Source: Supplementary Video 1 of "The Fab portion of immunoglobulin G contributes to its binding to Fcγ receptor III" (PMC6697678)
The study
The authors use high-speed atomic force microscopy (HS-AFM) and mass spectrometry on purified proteins to study how IgG1 antibodies, and Fc fragments cut from them with papain, interact with the soluble extracellular part of the human Fc receptor FcγRIIIa (domains D1 and D2).

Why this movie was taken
It belongs to the set with full-length IgG1 (Videos 1-3); Videos 4-6 use Fc fragments. Three antibodies were tested: PMF37 (human), trastuzumab (humanized) and rituximab (mouse/human chimeric). The file does not say which one is shown here; by order in the text it may be PMF37, but this is unsure. The receptor is held on nickel-coated mica by a C-terminal histidine tag, and IgG is added to the buffer (pH 8.0, room temperature). There are no cells and no fluorescent labels. In HS-AFM images of this kind, brighter colour normally means greater height. Single panel; printed clock 0 to 122.8 s, about 0.27 s per image (estimated from the clock and the number of distinct frames). Scale bar 50 nm.

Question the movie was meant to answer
Do individual antibody molecules interact with the surface-held receptor, and if so, where and for how long?

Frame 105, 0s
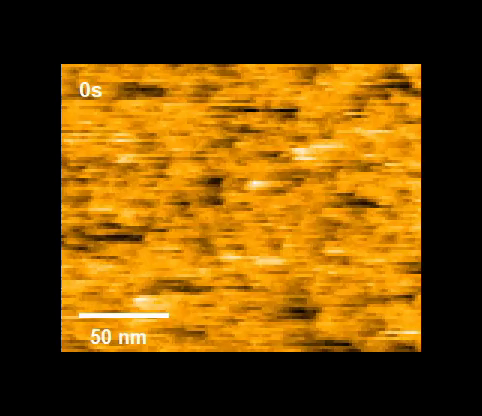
FcγRIIIa (CD16a) is the receptor natural killer cells and macrophages use to read IgG on a coated target. The antibody offered here is rituximab, a chimeric anti-CD20 IgG1, according to the movie's own title card. In crystal structures the receptor sits in the opening of the Fc horseshoe and contacts the lower hinges of both chains asymmetrically (PMC6641210), so one IgG engages one receptor. A single contact is weak to moderate and stronger when the Fc glycan lacks core fucose (PMC4596520); on cells, signalling that leads to killing requires many antibodies to cluster receptors. Here only the soluble D1-D2 part is present, tethered by its C-terminal tag, which should leave the binding face accessible, as at a membrane. The experiment asks whether single antibodies land on this layer, which part touches the receptor, and how long they stay.

At the start the surface appears to be a crowded receptor layer without a clearly resolved antibody. Low, uneven relief fills the roughly 200 nm wide field, with no gap that is clearly bare mica. An IgG, three lobes spanning roughly 10-15 nm, should stand above this. The few taller spots are small and span only a few scan lines, so they could be protruding receptors, brief IgG contacts or noise. The streaky texture probably mixes receptor wobble on flexible tethers with scan noise, so individual receptors cannot be counted.

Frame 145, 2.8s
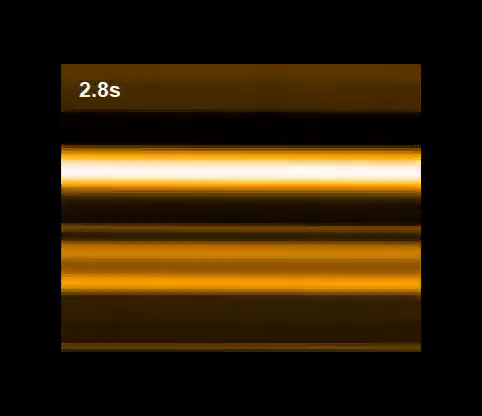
Over the first 1.4 s the receptor layer holds steady. A low patch at one edge, a small pit near the centre and a few tall spots return at the same places in successive scans, while the finer texture keeps changing. The recurring features are probably real gaps or thin spots and upright or clustered FcγRIIIa, whereas the flickering texture fits loosely tethered domains plus scan noise. Histidine-tag anchoring therefore seems to hold at least part of the layer in place.

From 1.6 s the tip begins to lose stable tracking. In that scan the same relief can still be matched beneath a smooth swell in height, so the receptors have not moved; by 2-2.8 s the bands run uniformly across the roughly 200 nm field, which no antibody or receptor could do, and only a brief lumpy strip at 2.4 s shows the layer. Adding IgG to the buffer is the likely cause, because the companion movies of other ligands lose the surface at a similar early stage, but no injection is visible. If so, the early scans are the receptor-only baseline, and their tall spots are unlikely to be antibodies. No binding can be read yet.

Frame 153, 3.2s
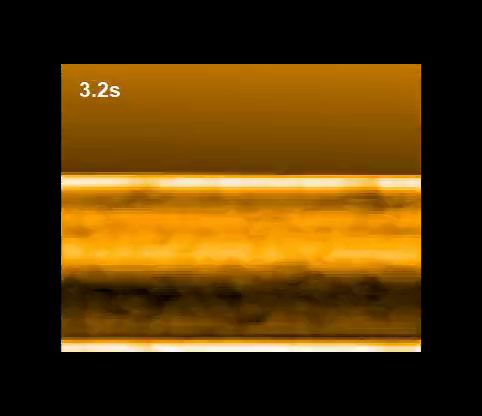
The receptor layer appears to have survived the disturbance, because fine, lumpy relief is back by 3 s and shows again across much of the 3.2 s scan. This supports the earlier reading that the tip lost the surface, and suggests the histidine-tag anchoring kept at least part of the FcγRIIIa on the mica. The full-width bands are still tracking offsets and part of the latest scan is featureless, so their height says nothing about bound protein. The pits and tall spots seen earlier cannot be matched, so some receptors may have been displaced or the imaged area may have shifted.

No antibody can be identified: nothing with the size or lobes of an IgG stands out and stays from one scan to the next. If the disturbance was IgG being added, which is still a guess, mixing and diffusion would have to bring molecules to the surface before they could bind, so this interval cannot be read as a lack of binding.

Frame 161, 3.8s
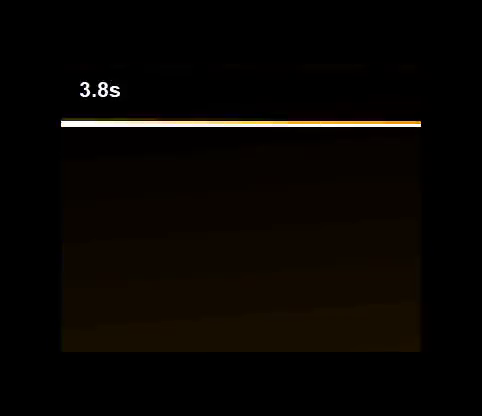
The receptor layer is out of view again, so neither FcγRIIIa nor IgG can be followed here. Faint lumpy relief, probably receptor, was still being traced in part of the field at 3.6 s, but by 3.8 s the scan is almost featureless apart from one uniform line across its full width. A layer of tethered proteins could not vanish so evenly across roughly 200 nm within one scan, so the tip has most likely lost the surface rather than the receptors having detached. The recovery at 3 s was brief, and the disturbance is not over.

A disturbance that has lasted more than two seconds and comes in bouts would fit liquid being added and mixed, possibly the IgG, though drift or an adjustment of the instrument would look the same. Any antibody landing now would go unseen, so binding times cannot be measured from this interval.

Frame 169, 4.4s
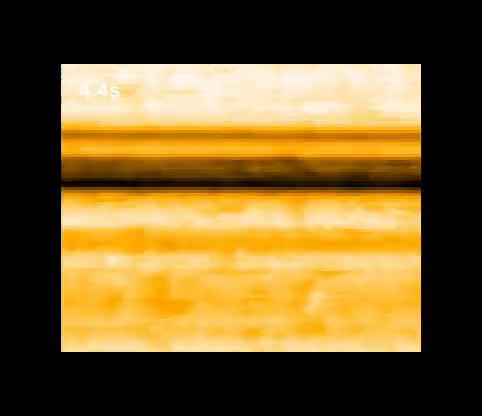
The receptor layer is being traced again, supporting the view that the tip had lost the surface rather than FcγRIIIa having come off the mica. Lumpy relief returns in separate strips at 4.0 s and spans most of the scan by 4.4 s. A layer rebuilding from solution would not reappear in strips that follow the scan lines.

The whole field now reads much higher, but this is not evidence of IgG coating the receptors: the level still jumps in full-width bands, so it mostly reflects the height feedback resettling. Local contrast within a band is more trustworthy. There, a few raised spots roughly 10 nm across stand slightly above their surroundings, a size that would fit a receptor cluster or part of an IgG. None shows three lobes, and each is seen in only one scan, so none can be called a binding event. Whether the texture is still receptor alone, or now includes some antibody, remains open until features recur in steady scans.

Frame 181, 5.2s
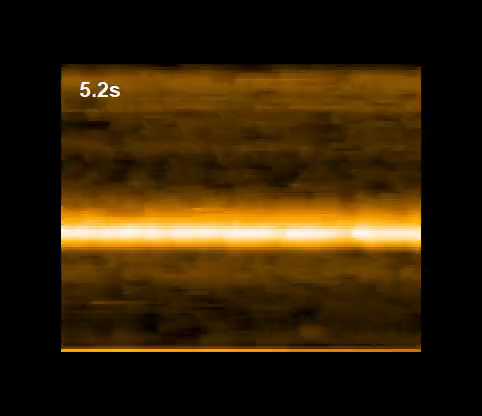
The FcγRIIIa layer is being traced across most of the field again by 5.2 s, with lumpy relief and small pits much like those in the opening scans. Contact was lost once more around 4.6 s, when a wide strip went featureless. The overall level has now dropped back, which argues against IgG having coated the receptors at 4.4 s, since a bound layer would hardly leave so evenly in under a second. The remaining full-width bright band shows that the distance between tip and surface is still unsettled.

A raised spot roughly 10-15 nm across seems to recur at 4.8 and 5.2 s, but the surrounding relief of the two scans cannot be matched, so it may not be the same place on the layer. It shows no three-lobed outline either. A receptor cluster fits as well as an IgG, and neither attachment nor a stay can be read from it.

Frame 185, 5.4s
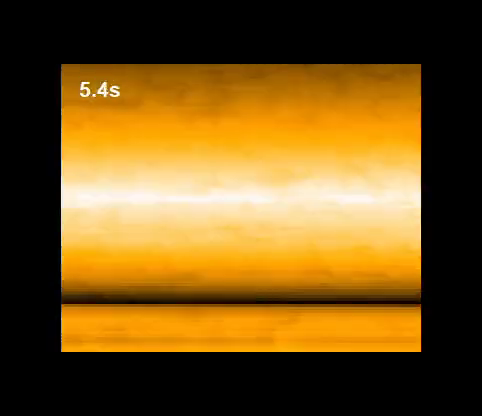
Nothing in this scan shows the FcγRIIIa layer itself changing, and no antibody can be recognised on it. The apparent height climbs and falls as one smooth swell across the full width, then jumps abruptly, all within about one scan. Proteins arriving singly from solution would make separate bumps, so the swell is most likely the tip-to-surface distance shifting. Faint mottling persists on its slopes, so the tip was probably still touching the layer for much of the scan, unlike the featureless stretches before. The disturbance has now gone on for nearly four seconds. Injected liquid or thermal drift of the cantilever could cause this; the movie cannot separate them.

The spot noted at 4.8 and 5.2 s is not distinguishable now. Its area lies beyond the abrupt jump, where relief is poor, so this cannot be read as detachment.

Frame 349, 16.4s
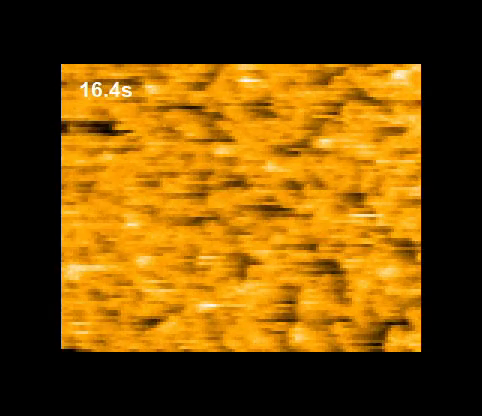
The same FcγRIIIa layer has come through the disturbance, although the view has shifted along it by about 65 nm. From 5.6 s relief is traced across the whole field, crowded and lumpy, and its gaps and bumps match those of the opening scans once that shift is allowed for. The tags therefore held most receptors in place, and it was the tip that had lost the surface. The low patch seen at one edge at the start returns as an edge gap, another gap recurs near the opposite lower corner, and finer relief between them keeps changing. This fits anchored receptors that are free to wobble, though the stronger streaking around 13.6-16.4 s may include poorer tracking.

One raised spot about 10 nm across recurs at nearly the same place from about 7 to 16.4 s. A tall spot already stood at the matching place before the disturbance, so it is probably upright or clustered receptor rather than newly bound IgG. A second spot near a corner is raised in most scans from 6 to 9 s and again late in the interval. Neither shows an IgG's three lobes or a clear arrival, so their persistence is not a dwell time. No wholesale coating by IgG is evident, but antibody mixed among the lumps cannot be excluded.

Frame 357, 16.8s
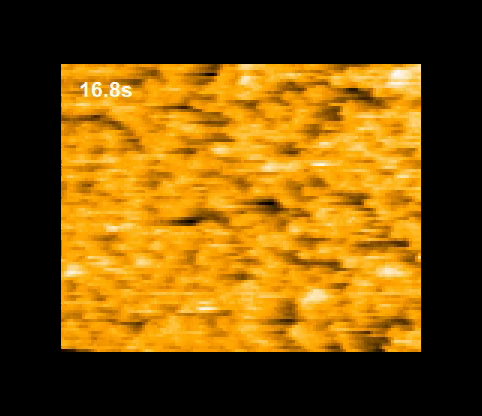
The FcγRIIIa layer holds its arrangement over these 0.4 s, but one new protrusion is the clearest candidate yet for something landing on it. A raised spot, roughly 14 by 8 nm, stands out at 16.8 s on a site that was at background height in the two scans before, about 40 nm from a spot that recurs in all three. Its size would suit part of an IgG or a compact view of one, and an arrival from solution would be this abrupt. No three-lobed outline is resolved, though, and a tethered receptor swinging upright or a neighbour shifting sideways could look similar, so it must recur before it counts as binding.

The gap at the edge is narrower and shallower at 16.8 s, perhaps because wobbling receptors lean into it, while the gap near the opposite lower corner persists. The whole field briefly reads lower at 16.6 s and recovers, which is a height offset, not protein leaving and returning.

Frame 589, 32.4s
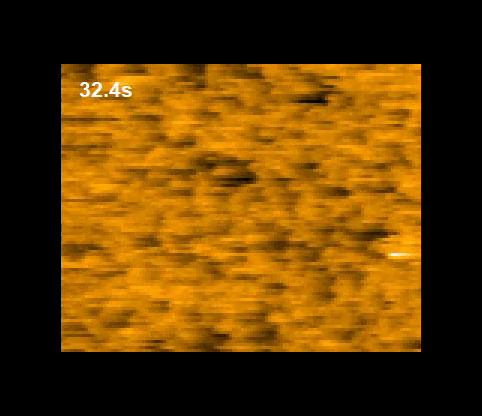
The candidate landing at 16.8 s did not become a lasting attachment: its site is back at background by 17.2 s and stays so through 20 s. A very brief IgG contact would fit, as low-affinity FcγRIIIa contacts are short, but so would one swing of a tethered receptor, so it yields no dwell time.

The spot about 40 nm from it is more persistent. A protrusion near that site, close to one edge, recurs through 32.4 s, shifting by about 10-15 nm, of which about 6 nm is slow drift of the whole layer. It alternates between a compact bump and a bright sliver only one or two scan lines thick, and is at background in some scans, as something loosely held would be if the tip caught it only partly. A mobile upright receptor, a bound IgG, or successive visitors all fit.

A tall streak beside the central gap at 29.6 s is gone by 32.4 s, too brief and scan-aligned to call binding. That gap mostly keeps returning, so the FcγRIIIa layer remains largely anchored while the field-wide height swings are offsets.

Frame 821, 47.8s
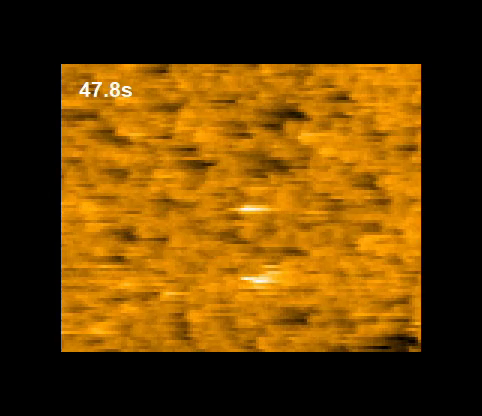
The FcγRIIIa layer loosens and closes up again, while tall protrusions become somewhat more frequent. A narrow cleft, up to roughly 100 nm long, runs inward from the edge gap by 37.4 s, persists at 40 s, shortens by 42.8 s and is largely closed by 45.2 s. Tethered receptors probably parted and crowded back, though desorption and refilling, or pushing by the tip, could do the same.

The edge protrusion is not lost with the cleft's opening: it is tall and compact at 38.2-38.4 s and a thin sliver at 39.2 s, before becoming indistinct. It had thus recurred since 31.5 s, with gaps, so a loosely held IgG or repeated visits fit, and so would a mobile receptor. A protrusion beside the shrinking cleft at 42.8 s does not last; its long tail suggests the tip dragged something loosely held.

A better candidate appears below the central gap at about 44.4 s, on a site that was at background before, and stays in nearly every scan to 47.8 s. A second lands about 40-50 nm away at 47.6 s. Abrupt arrival and steady holding for over 3 s suit an IgG contact, but neither shows three lobes, and mobile receptors remain possible. The generally raised level at 45.2 s reverses, so it is not coating.

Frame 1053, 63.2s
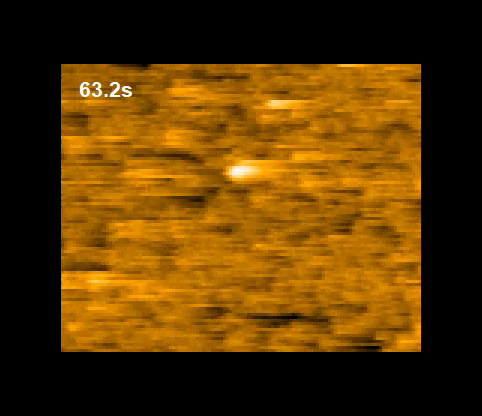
Protrusions arrive and leave more often on the FcγRIIIa layer, and some now stay for seconds, as reversible IgG contacts would. The candidate below the central gap remains to about 48-49 s and returns at times until about 52 s. Another stands beside the lower corner gap from about 50.8 s, tall in nearly every scan to 55.2 s and weak by 56 s, shifting back and forth by 10-20 nm as something pivoting or re-engaging would. If it was one molecule, it stayed about 5 s.

From 61 s arrivals cluster. One protrusion comes up at about 61.2 s and is still present at 63.2 s. A broader, lower one appears abruptly near one edge at 62 s and stays. The clearest so far comes up between 62.8 and 63 s on a site that was flat until then: compact, roughly 18 by 11 nm, and several scan lines thick, so not single-line noise. A whole IgG would fit its size, but no lobes are resolved, so its Fc and Fab arms cannot be told apart. It sits close to the former central gap, which is hard to find by 60.6 s.

The layer drifts slowly as a whole, about 0.8 nm per second, but a cleft near the lower edge recurs from 52.8 to 63.2 s, so it remains partly anchored.

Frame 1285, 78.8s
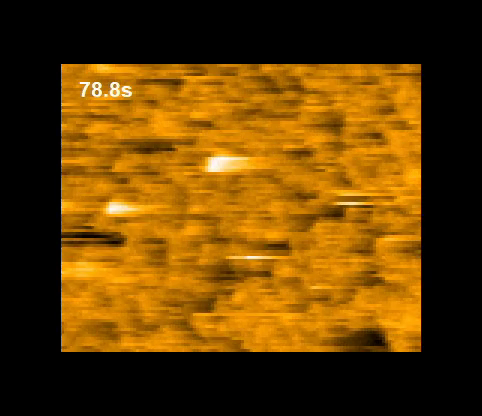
The protrusion that came up at 63 s is now the strongest candidate for an IgG held on the FcγRIIIa layer: it is present in most scans over about 15.8 s, far longer than the early visits. It covers several scan lines and looks double at 66 s, which might be two antibody lobes, but without a third lobe the contacting arm cannot be identified. Between 71 and 73.6 s it shifts by roughly 14 nm, more than the drift of the layer, while the lower, broader edge protrusion present since 62 s barely moves, so it probably swung, or stepped to a neighbouring receptor. It is lower between about 76 and 78.4 s and tall again at 78.8 s, so tilting, or loss and rebinding, could make this less than one continuous contact. A mobile receptor cluster also remains possible.

Other contacts come and go around it. A tall one stands at the opposite edge in every scan from about 66.8 to 69.4 s and is then gone, a clean visit of about 3 s. A site about 60 nm from the main candidate is raised in single scans from 67.6 s onward and is compact at 78.8 s, so it is a place visited repeatedly, or a receptor that swings upright, rather than a fresh arrival. Tall protrusions now number about two per scan, several times more than in the first 40 s, which fits IgG reaching the layer slowly.

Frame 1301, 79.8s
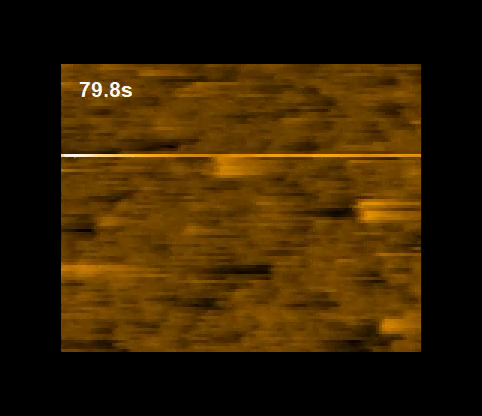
The strongest IgG candidate stays put on the FcγRIIIa layer, returning in all five scans over this second at nearly the same site, so here at least it behaves as something continuously held. By contrast, the possible arrival about 60 nm from it is gone by 79 s; a brief IgG contact or a receptor swinging upright would fit.

Near the edge of the field, a thin streak seen at 78.8 and 79 s gives way by 79.2 s to a broader protrusion roughly 12 nm further out. It persists to 79.8 s and looks two-part at 79.6 s. One IgG, first loosely held and then settling onto a neighbouring receptor, could do this, but so could one molecule leaving and another landing, or a push from the tip. Another low protrusion appears beside the lower corner gap at 79.6 and 79.8 s.

No three-lobed outline identifies the contacting arm. The final darkening is a height offset, not protein loss.

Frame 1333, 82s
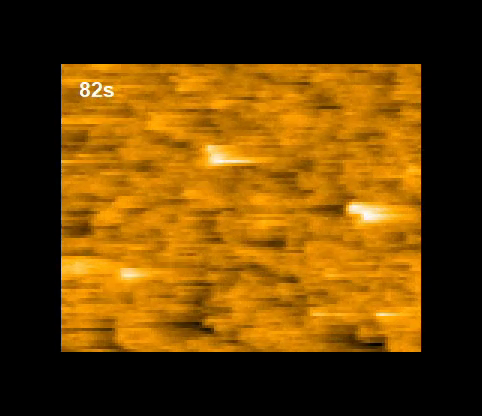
Three molecules, or clusters, now stay held on the FcγRIIIa layer while shorter visitors come and go, as mixed-lifetime IgG contacts would. The newer edge protrusion persists in every scan and from 80.6 s often shows two lobes about 7-8 nm apart, close to the arm spacing of an IgG. It looks smaller at 81.6 s but recovers its two-lobed form by 82 s. This strengthens it as an antibody candidate, though two neighbouring receptors could look alike and the contacting arm stays unknown.

The older central candidate also persists, but shifts about 10 nm at 81.6 s and partly returns at 82 s. The edge protrusion barely moves, so this is not drift; a molecule pivoting on a flexible receptor, or nudged by the tip, would do it. At the opposite edge the broad, low protrusion present since 62 s is still there.

The low protrusion by the corner gap fades after 80.8 s. A tall one appears near the opposite lower corner at 81.4 s, stands about 9 nm away and striped at 81.6 s, and at 82 s a compact spot lies about 30 nm further on: one molecule hopping, or separate visits.

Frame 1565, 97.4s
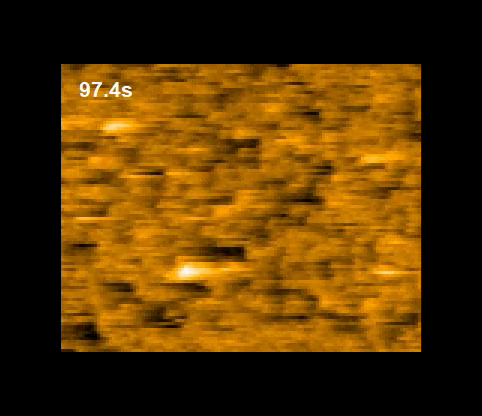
The long-held candidates leave the FcγRIIIa layer one after another, as reversible IgG contacts should. The central one is in place until 82.4 s; at 82.8 s its site is empty and a similar protrusion stands about 20 nm away, then fades, as a last step to a neighbouring receptor before release would look. If held without a break it stayed nearly 20 s. The two-lobed edge one is gone by 83.6 s, after about 4 s. The broad, low one at the opposite edge fades around 90 s, having moved only with the drifting layer for about 28 s, so it was firmly held or was a receptor cluster.

Another protrusion appears abruptly at 87 s about 45 nm from the central one's last site. It recurs in nearly every scan to 97.4 s, wandering 10-15 nm and getting lower at times, as something pivoting on a flexible receptor would. It could be a new arrival or the older molecule rebound. A further visitor stands near the edge with the corner gap at 94.6-96.8 s.

In the lower part of the layer, a compact protrusion first seen at about 91.6 s occupies successive positions at 92.4, 94.8 and 97.4 s, roughly 14 nm apart. The upper one barely moves between the last two, so drift does not explain this. An IgG hopping between neighbouring receptors would, but so would separate visits or pushing by the tip. No three-lobed outline identifies the contacting arm.

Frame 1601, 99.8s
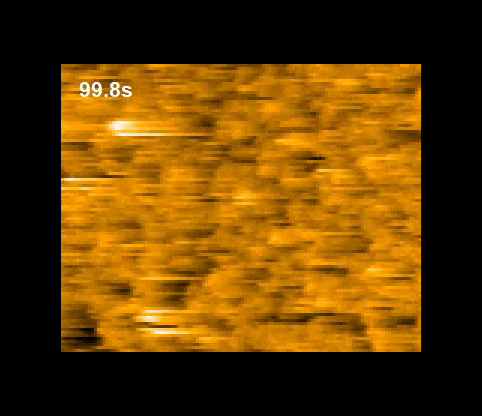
The molecule in the lower part of the FcγRIIIa layer appears to be wandering between receptors. It is compact at 97.4 s, looks two-part at 97.6 s, shifts about 7 nm one way by 98.2 s, then turns back. From 98.8 to 99.2 s only thin slivers mark its path, as something loosely held would leave, and at 99.8 s a taller, two-part form stands about 20 nm further on, where a gap lay at 99.2 s. The closely spaced positions now favour one moving object over the separate visits I allowed for, although the last step could be departure and a new landing. An IgG repeatedly loosening and re-engaging would fit. The reversal argues against steady pushing by the tip, but not against occasional nudges.

The upper protrusion stays within about 5 nm and stands taller from 97.6 s, so drift cannot explain the other's path. If held without a break since 87 s, it has stayed nearly 13 s. Neither shows three lobes, so mobile receptor clusters remain possible and the contacting arm is unknown.

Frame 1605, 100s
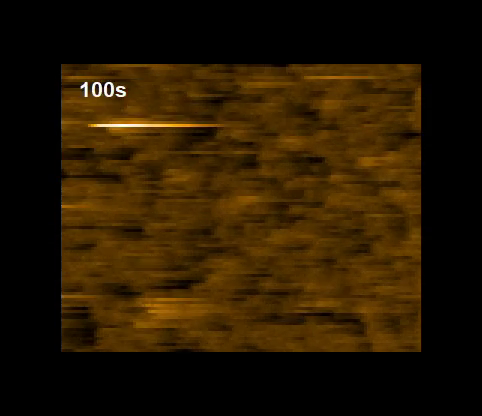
The upper molecule or cluster loosens on the FcγRIIIa layer, as a weakly held IgG might. Compact and several scan lines thick at 99.8 s, it is reduced at 100 s to essentially one bright line with a long trailing tail, at nearly the same site. At this scan rate one line lasts only a few milliseconds, so the protrusion probably swung aside, lay down or detached as the tip passed. The tip may have caused this. Only its return at the same site would argue against loss.

The lower candidate's site is still occupied, but by a broader, less distinct raised patch centred roughly 8-10 nm away. A mobile antibody blurred between neighbouring receptors would fit, as would shifting receptors. A thin edge streak from 99.8 s is gone, too brief to call binding.

The corner gap stays put, so the layer remains anchored and drift is not responsible. The field-wide darkening is a height-scale or offset change, not protein loss.

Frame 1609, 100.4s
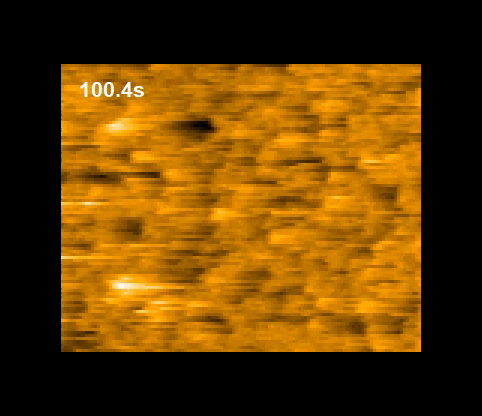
The upper molecule or cluster probably never left the FcγRIIIa layer. It is back at 100.4 s as a bump several scan lines thick, within about 5 nm of its last site, so the sliver at 100 s fits a swing or brief tilt better than detachment. Quick rebinding remains possible. If it was held throughout, its stay since 87 s now exceeds 13 s. The dark spot trailing it may be a real gap or the tip recovering after a tall object.

Lower down, a tall protrusion now stands about 25-30 nm from the centre of the broad patch, where a gap lay at 100 s. Part of that patch remains raised, so a second IgG landing, or a receptor swinging upright, fits at least as well as the wandering molecule making another step. It shows no three lobes.

The corner gap is shallower, but a pit and a cleft between the two candidates return in place, ruling out drift. The field-wide brightening is a height-scale or offset change, not coating.

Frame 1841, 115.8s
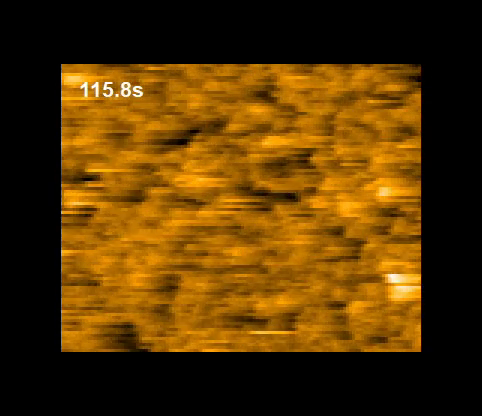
The upper and lower candidates loosen and fade from the FcγRIIIa layer while a new one settles near the opposite edge, the turnover expected of reversible IgG contacts. The upper molecule or cluster shifts about 10 nm and stands clear until about 103 s. After that it returns only now and then, two-part at 105.2 s, a bump at 106.8 s and a thin sliver at 108.6 s, last clear at 109.4 s. It had been continuously visible for about 16 s and at least intermittently for 22 s, as something increasingly loosely held, or rebinding, would be. In the lower part, two compact protrusions stand about 30 nm apart at 100.8 s, which favours a second molecule over one wandering. The nearer is last seen at 101.6 s; the other flickers as streaks until about 103.8 s.

The edge candidate first stands out at about 102.2 s and recurs through 115.8 s, in nearly every scan after 104 s, so it may have been held for about 13 s. It shifts by roughly 10 nm until 105.6 s, then stays within a few nanometres. Its two parts at 115.8 s are split by a single dark scan line, which could be a tip skip rather than antibody lobes. A receptor cluster remains possible.

Shorter visitors stand out below the centre, on and off from 104.6 to 109.4 s, and elsewhere at 110.8-111 and 113.2 s. The pit that trailed the upper protrusion recurs without it, so it was a real gap in the layer.

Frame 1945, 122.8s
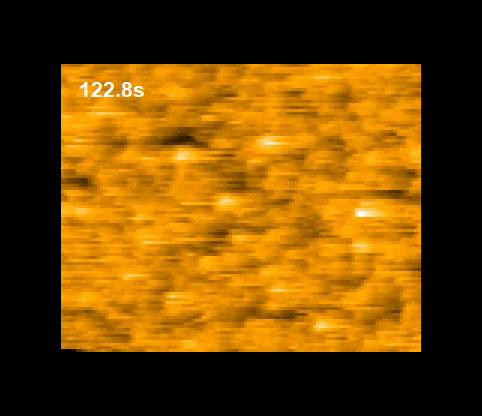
The edge candidate leaves the FcγRIIIa layer: it is tall at 115.8 s and gone from the next scans, so if held without a break since about 102.2 s it stayed roughly 13 s. Shorter visits follow, as reversible IgG contacts would produce. Near the centre, raised streaks at 116-116.8 s give way to a compact protrusion from 117.2 to 118 s, and at 118.2 s one roughly 14 nm across stands about 15 nm further on, fading by 118.8 s. One loosely held molecule settling and stepping would fit, but so would two visits. Another protrusion stands close to a corner in every scan from 119.6 to 120.8 s and is then gone, a visit of about 1.3 s. A fainter bump comes and goes until the end, when several other spots stand out.

The upper gap and an edge pit mostly recur, so the receptors stay anchored within a slowly drifting view. The final brightening is mostly an offset.

The movie ends with protrusions lasting from a single scan to about 20 s, or about 28 s if the low edge one seen from 62 s is counted. Without three lobes, mobile receptors remain possible and the contacting arm stays unknown.

